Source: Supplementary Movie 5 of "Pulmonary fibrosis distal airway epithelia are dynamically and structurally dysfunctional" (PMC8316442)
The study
The authors grow primary human airway epithelial cells from the small (distal, under about 2 mm) airways of donors with and without IPF on porous Transwell membranes at an air-liquid interface (ALI), where they form a pseudostratified layer. They film the layers and measure cell movement and cell shape, and test what EGFR/ERBB and YAP signalling do to them.

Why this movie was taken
It is the untreated comparison for matching films of control layers given a YAP activator (XMU-MP-1) or the EGFR ligand amphiregulin (AREG). The cells are from control donors with no history of chronic lung disease, filmed from day 14 to day 16 of ALI. Single panel, phase contrast, 20x, 37 °C and 5% CO2; no fluorescent marker, so the grey levels are phase contrast only. One image every 20 min for 48 h; the red clock at top left reads hours:minutes (00:20 to 48:00). Scale bar 100 µm.

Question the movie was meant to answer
How much, if at all, do cells in an untreated control layer move over 48 h, and does this change with time?

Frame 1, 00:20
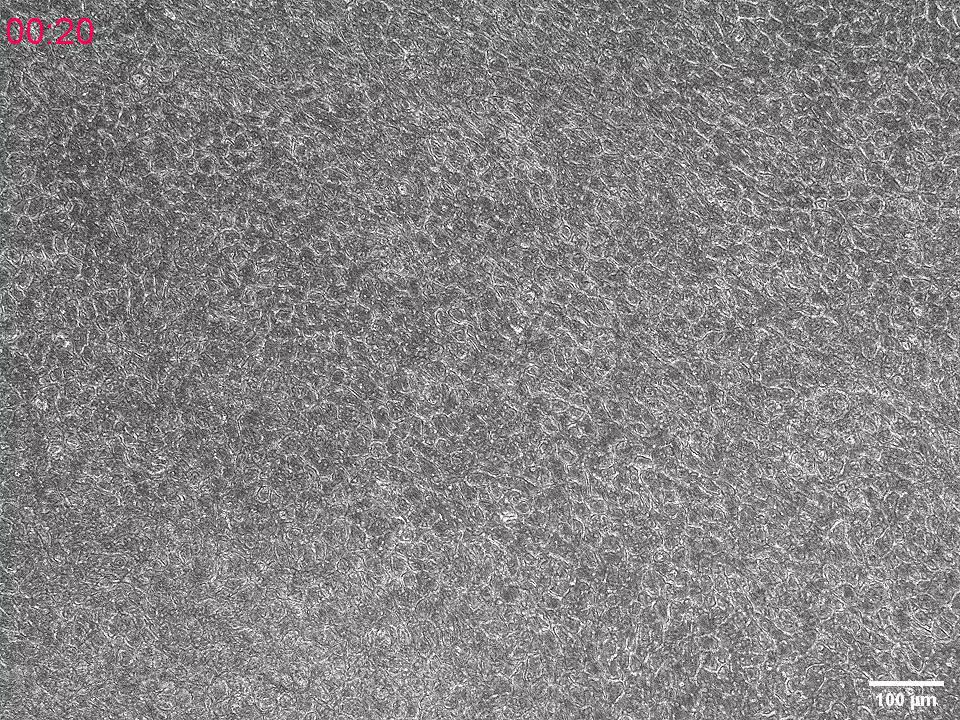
The system is a distal airway epithelium rebuilt from healthy donors' small-airway cells. Basal cells sit on the porous membrane, fed from below, and give rise to the secretory and ciliated cells that reach the air surface. Tight junctions seal the layer, while adherens junctions couple each cell's actomyosin cortex to its neighbours, so a cell can move only if neighbours move with it or exchange places. In other airway cultures, newly confluent layers flow collectively and then typically jam into a near-solid state as they mature; the timing varies with donor. EGFR/ERBB and YAP signalling, which support growth and repair, could keep or make a layer mobile. This untreated film provides the baseline for testing that.

At day 14 the layer is confluent: cell borders and fine texture fill the field, with no wound or free edge to draw cells into migration. Many outlines are compact and rounded, roughly 20–30 µm across, among short, slanting, elongated contours. Those could be stretched surface cells or borders of deeper cells, since phase contrast superimposes the layers, and neither cilia nor cell types can be identified. The packing is compatible with a jammed sheet, but one frame cannot show whether cells are moving; that requires following the same outlines over time.

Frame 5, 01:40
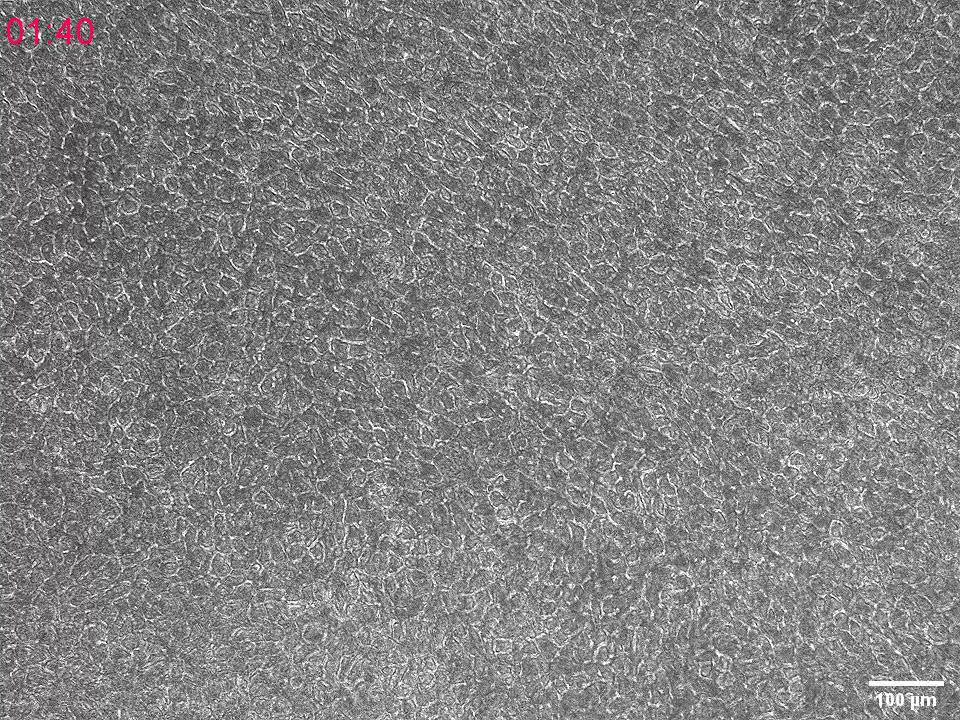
The epithelium stays confluent, but its cells are not quite still: they creep, and one region creeps together. Between 20-min images a typical patch of a few cells shifts by about 0.7 µm, or roughly 1.7 µm net per hour. In the lower left part of the layer many patches go the same way, about 2–3 µm toward its upper part in 80 minutes. Two bright bodies in the middle and below the centre of the layer hold within about 5 µm. Cells that move together while their junctions stay closed can creep without opening a gap, as here, but the whole sheet does not stream.

Many cell borders become crisper and more continuous around 01:00, and some seem to appear or vanish. Because this happens across the layer at once, it probably reflects a settling focal plane through the pseudostratified cells rather than new junctions. Shape changes and neighbour exchanges of single cells cannot yet be judged, and a preparation still settling after it was placed on the microscope could add to the creep.

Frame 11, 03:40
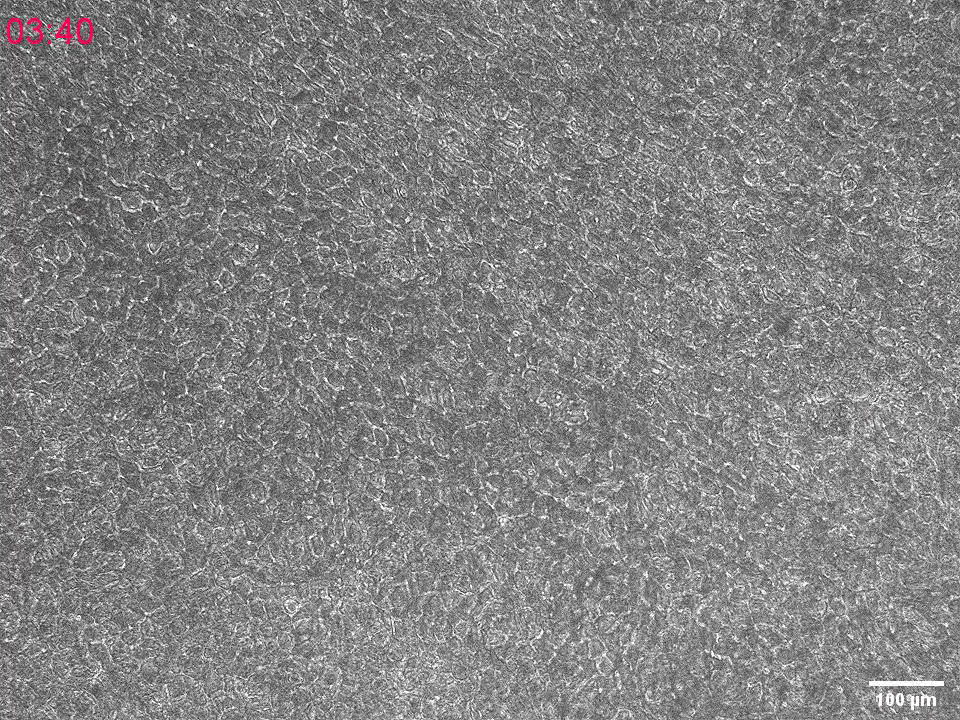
The layer stays confluent while part of it drifts as a group, the clearest movement so far. In the lower left, cells shift on average about 5 µm toward the upper part of the layer in two hours; cells along the right edge shift about 3 µm the opposite way, and the middle moves little. A typical patch moves about 2 µm net per hour. Neighbouring patches share direction from one image to the next, as expected where junctions make cells pull one another along.

The two bright bodies in the middle and below the centre stay within about 5 µm, so the stage is steady; they mark the field rather than the cells, which slide past them. The two sides move in opposite directions too unevenly for the whole culture simply to have turned. The remaining readings are collective creep in a layer not yet fully arrested, or relaxation after handling.

Borders grow softer and more broken from about 02:40, reversing the earlier sharpening, so a wandering focal plane explains part of why many outlines cannot be matched to 01:40.

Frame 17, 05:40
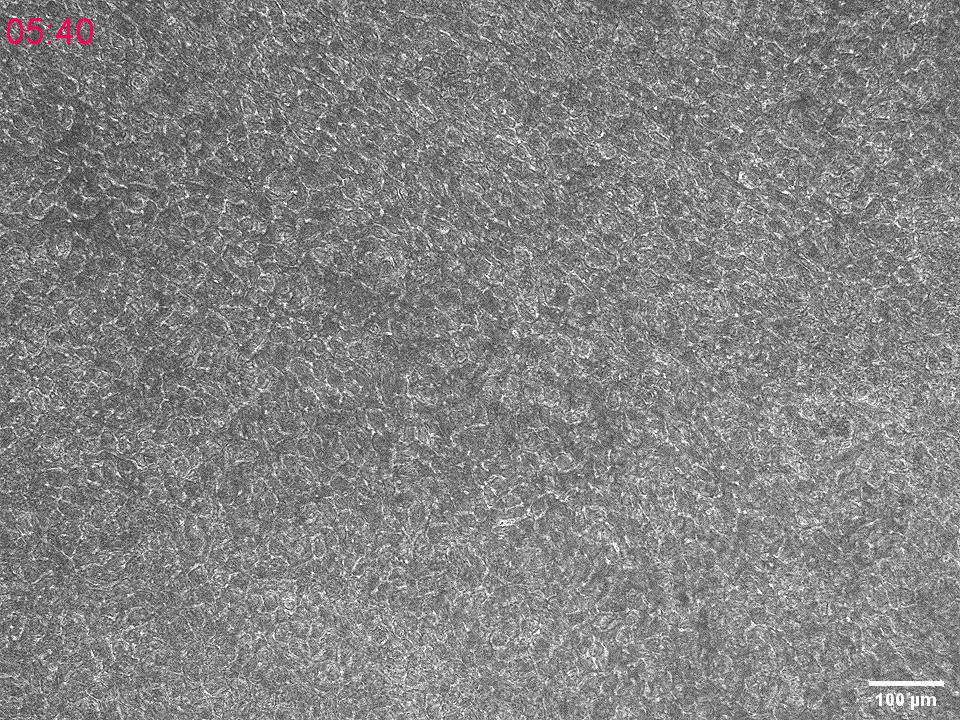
The regional drift is dying away while the epithelium stays confluent. Cells in the lower left advance on average less than 2 µm in these two hours, against about 5 µm in the previous two; those along the right edge still shift by about 2–3 µm the other way. Borders followed over consecutive images in the lower left rise early in the film and then level off near 05:00. The faint texture there that stays the same throughout did not move with them, so cells probably travelled over a fixed membrane. A collective movement that stops without a gap opening suggests that crowding and junctional tension have balanced the forces driving it.

The layer is not arrested: a typical patch still moves nearly 2 µm net per hour, and borders flex or vanish between images. Slow rearrangement, focus and surface relief could all do this. Elongated contours still slant the same way across the upper part of the layer, so this creep has not reorganised it. The middle and lower bright bodies hold their places.

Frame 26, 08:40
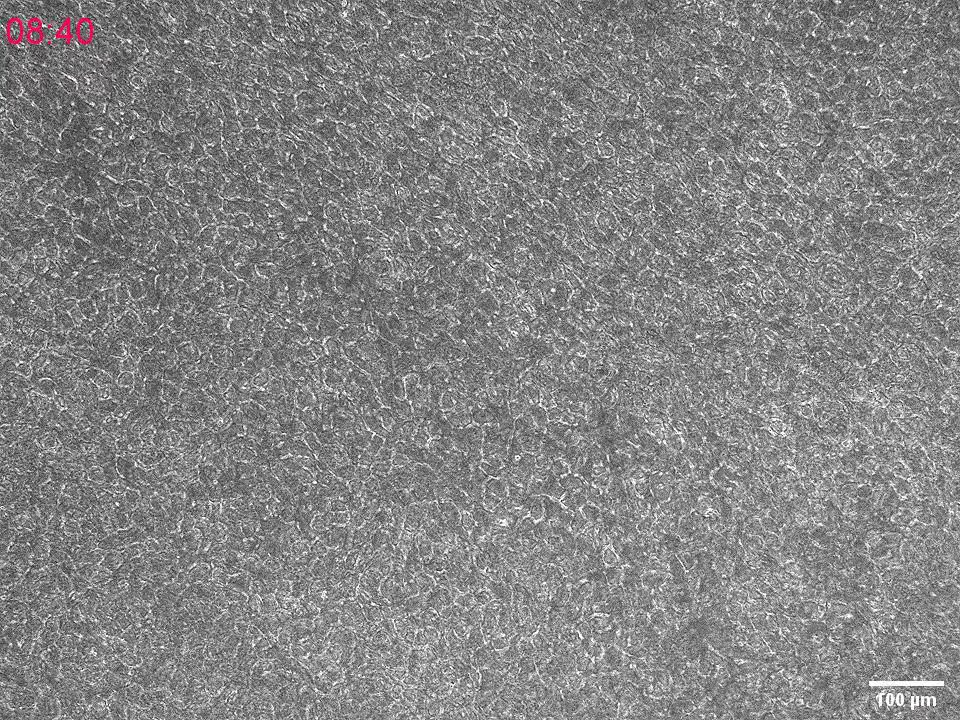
The control epithelium slows and its cells settle into place. The collective drift in the lower left is now negligible on average, and a typical patch moves about 1.3 µm net per hour, down from nearly 2 µm. Over the full three hours it ends only about 2.5 µm from where it began, much less than the sum of its 20-min steps, so cells mostly jitter back and forth within the space their neighbours leave. That is what caging by crowding and cell–cell adhesion would produce.

Single outlines agree. A rounded outline about 30 µm across, next to the bright body below the centre of the field, keeps its place within about 5 µm, and a looped border farther toward the centre also stays close to where it was. Patches of a few cells average over their members, so exchanges between individual neighbours could still occur, particularly in the finer-textured lower part. The slanted alignment of the upper region persists, and no stream or gap develops. The focus is steadier than in the first hours, so lost definition is an unlikely cause of the slowing.

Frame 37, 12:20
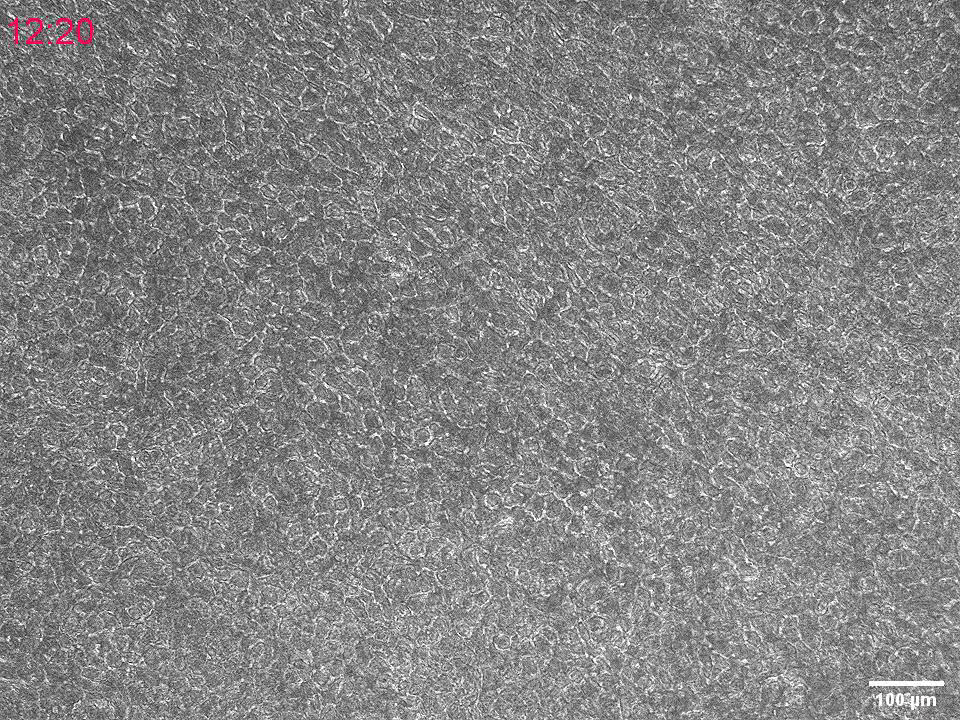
The control epithelium shows little net movement and its cells remain caged. A typical patch of cells ends these 220 minutes only about 2 µm from its start, while moving about 1.2 µm net in any one hour, so its steps largely cancel. Cells confined by their neighbours, with cortices that contract and relax, would behave like this.

Single borders fit that reading. An elongated outline about 150 µm from the bright body below the centre shifts by only about 5 µm, and a branched border between them stays close to its place until about 11:40. If that branch is a true vertex, the cells meeting there probably kept their neighbours for three hours. The rounded outline beside the bright body has changed, but its lower border lies where it did at 08:40, so the cell probably reshaped in place rather than migrated.

The hourly movement is scarcely lower than in the previous interval, so the fall after the early drift has levelled. Both bright bodies and the slanted alignment persist, with no stream or gap.

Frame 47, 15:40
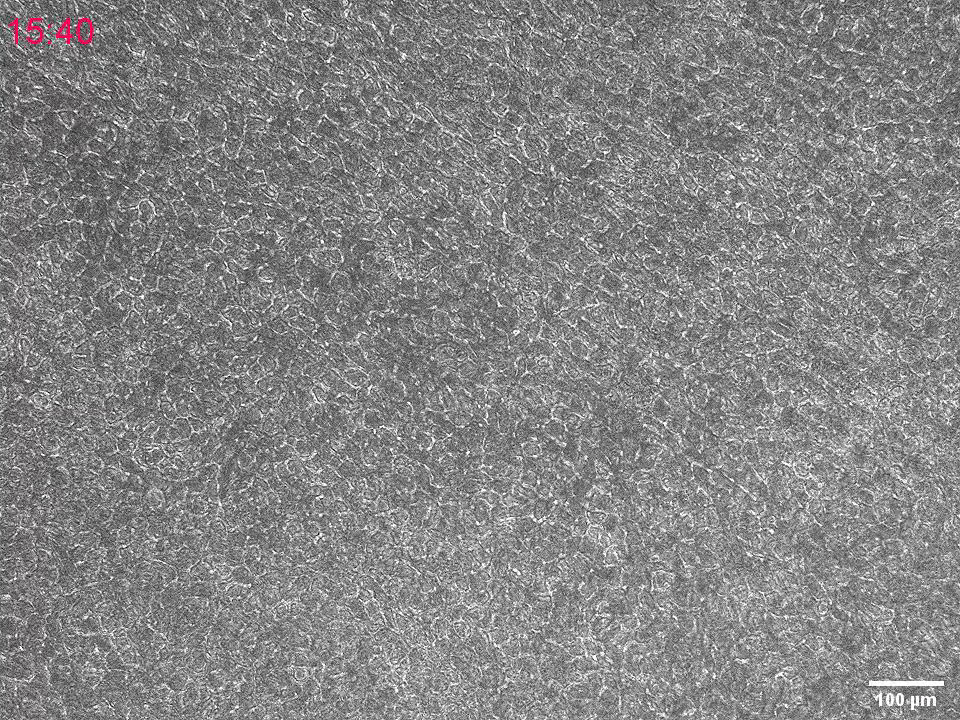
The control epithelium still shows no sheet-wide stream, gap or free edge, and its cells jitter in place. A typical patch moves about 1.1–1.2 µm net in an hour and only about 2 µm over the full 200 minutes. Movement that fails to add up with time is the signature of cells held in cages by their neighbours.

The two bright bodies, one in the middle of the layer and one below the centre, change in outline but remain at the same places through 15:40. Cells shift and reshape around them, so they are probably particles fixed to the membrane or trapped in the layer, and they confirm a steady field.

Some cell outlines also hold. A curved border beside the lower body stays close to its place from 12:20 to 15:40, a loop just above the middle stays within about 5 µm from 14:00 to 15:00, and a small rounded outline in the upper left has a close, narrower match at 15:40. If these are cells, they reshaped without migrating. The persistent slanted alignment argues against large-scale reorganisation, and the hourly movement has changed little since 12:20.

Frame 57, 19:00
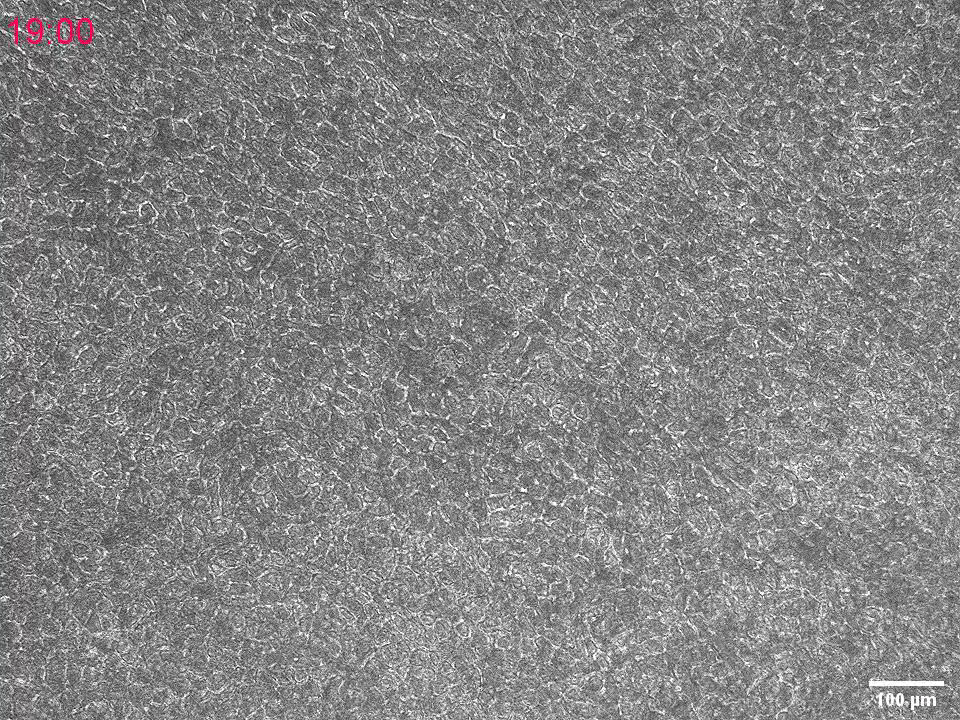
The control epithelium still holds its cells in place. A typical patch moves about 1.2 µm net in an hour but only about 2.3 µm over these 200 minutes, and the small rounded outline in the upper left, about 25 µm across, keeps its place within about 5 µm. In the lower right, a slanted border and a bright cluster of contours also recur less than a cell diameter from where they were. Crowding and adhesion probably cage these cells, while cortical contractions jostle their borders between images.

One brief local event stands out in the lower right. A ring about 40 µm across is clear at 16:00, shrinks to about 30 µm with a bright centre at 16:20, leaves two small bright remnants at 16:40 and is gone by 17:00. A swollen or extruding cell, a rounding and dividing pair, or a droplet of mucus could do this; no daughter cells can be followed, and the layer shows no lasting gap. Whatever it was, neighbouring cells did not stream toward it.

The slanted alignment persists, and the speed has not measurably changed since 15:40.

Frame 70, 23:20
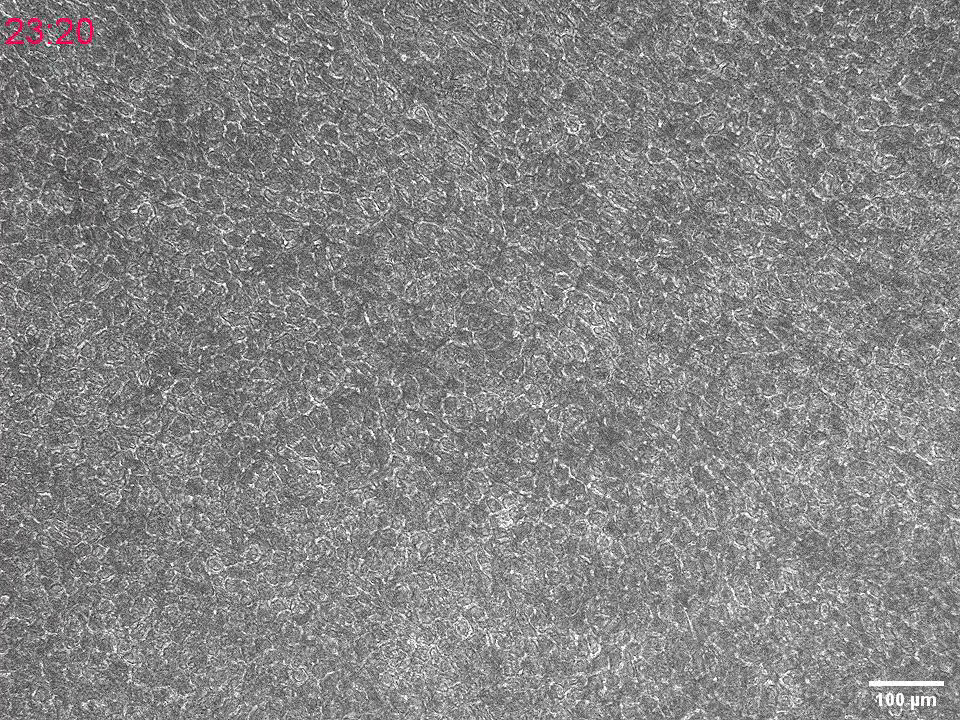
The control epithelium again makes no net progress. A typical patch of cells lies about 2.5 µm from its start after these 260 minutes, although it moves about 1.2 µm net in a single hour. Successive movements share direction briefly but lose it within the hour, so cells rattle in their cages rather than migrate. The layer stays confluent, with no stream, gap or free edge.

The small rounded outline in the upper left holds within about 5 µm and is one of the clearest candidates for a single caged cell. A smaller ring in the upper right and the bright cluster below the centre also hold, but they may be particles on the membrane and mainly show that the field is steady.

Borders around these landmarks flex, fade and return. Contracting cortices would do this without any change of neighbours; shifting focus could look the same, and a few exchanges could be hidden within it. The slanted alignment persists in the upper region. A jammed layer is now the well-supported reading, with no clear change in speed over this interval.

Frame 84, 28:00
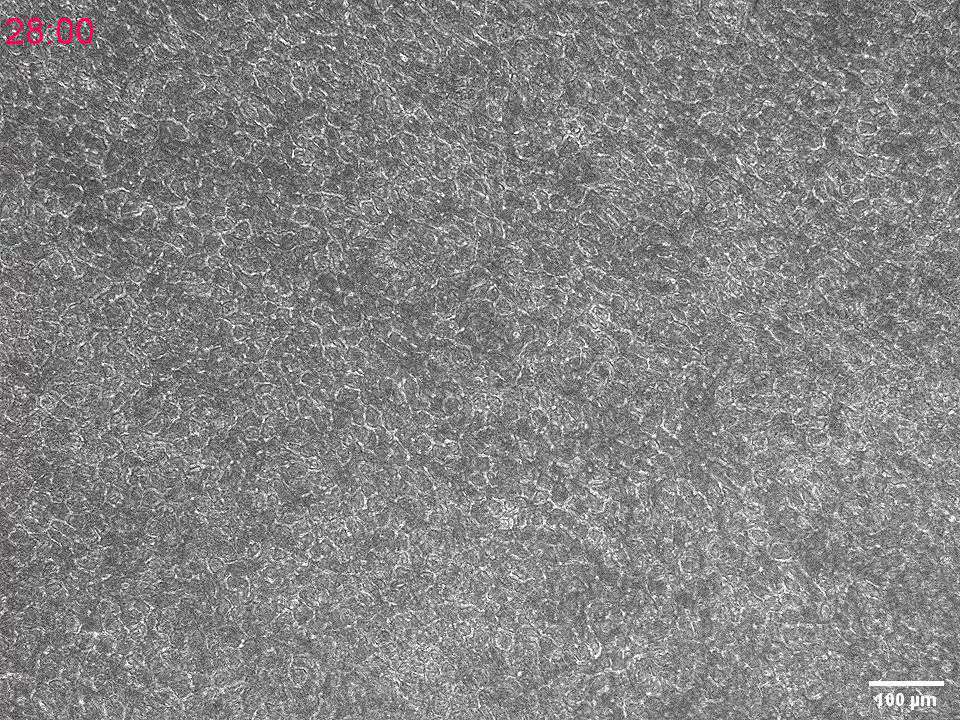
The control epithelium stays confluent past the halfway point of the film, and its cells are a little quieter. A typical patch moves about 1.1 µm net in an hour and ends these 280 minutes only about 2.3 µm away, or 0.5 µm per hour over the interval. More of each cell-border pattern also survives an hour than in the preceding interval. Tighter caging by crowding and adhesion, or weaker cortical activity, would both give this; the difference is small.

The bright clusters below the centre and near the top of the layer and the small ring in the upper right hold within about 5 µm. They may be fixed particles, so they chiefly show a steady field. A rounded outline right of centre recurs at nearly the same place.

A bright crescent, roughly 25 µm across, right of centre is faint at 24:40, clear at 25:00 and gone by 25:20 without a gap. It could be a cell rounding briefly, perhaps to divide, or passing mucus or debris; no daughter cells or extrusion can be identified. The upper region keeps its slant.

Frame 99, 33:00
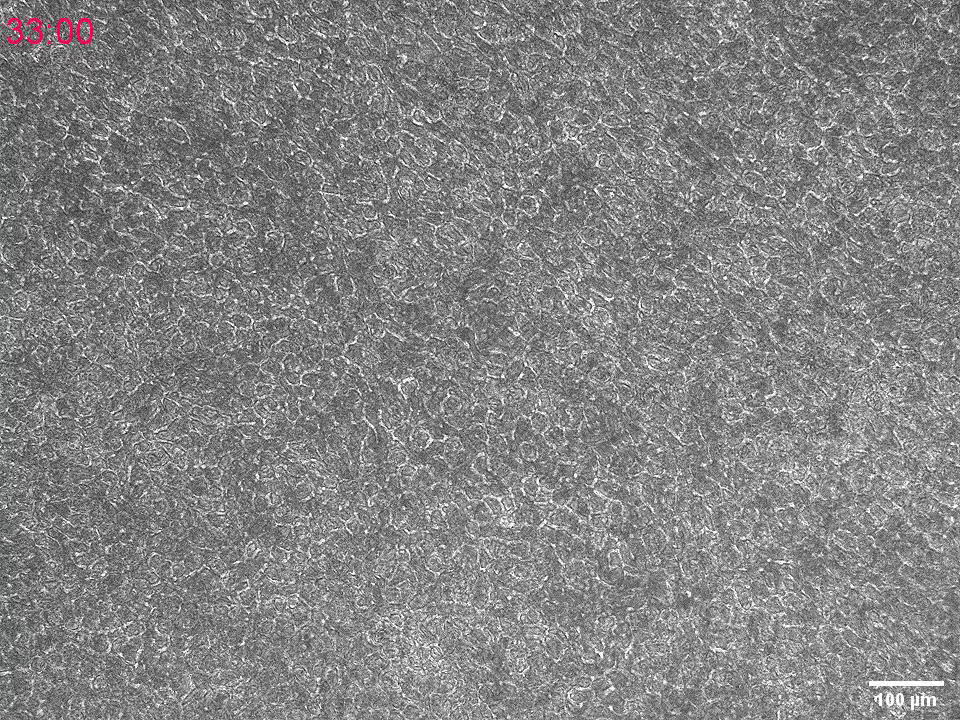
The control epithelium is slightly slower again and shows no net flow over these five hours. A typical patch moves about 1.0 µm net in an hour and only about 2.3 µm in all. Many borders followed from image to image keep their place for the whole interval, so cells whose outlines fade are often still there.

The upper left shows this well. A curved border loses definition around 29:00–29:40, then is clear again by 31:20 and at 33:00, within about 5 µm of where it began. Nearby, a rounded outline can be matched from 30:20 to 33:00 with similarly little displacement. If each is one cell, the border's return suggests that focus or surface shape hid it briefly while its neighbours held it. That fits caging by adhesion and crowding with flexing cortices, although a replacement cell with a similar outline cannot be excluded.

The bright cluster below the centre and the slanted alignment of the upper region persist. Movement has eased by less than a tenth since the previous interval, a change too small to mean much by itself.

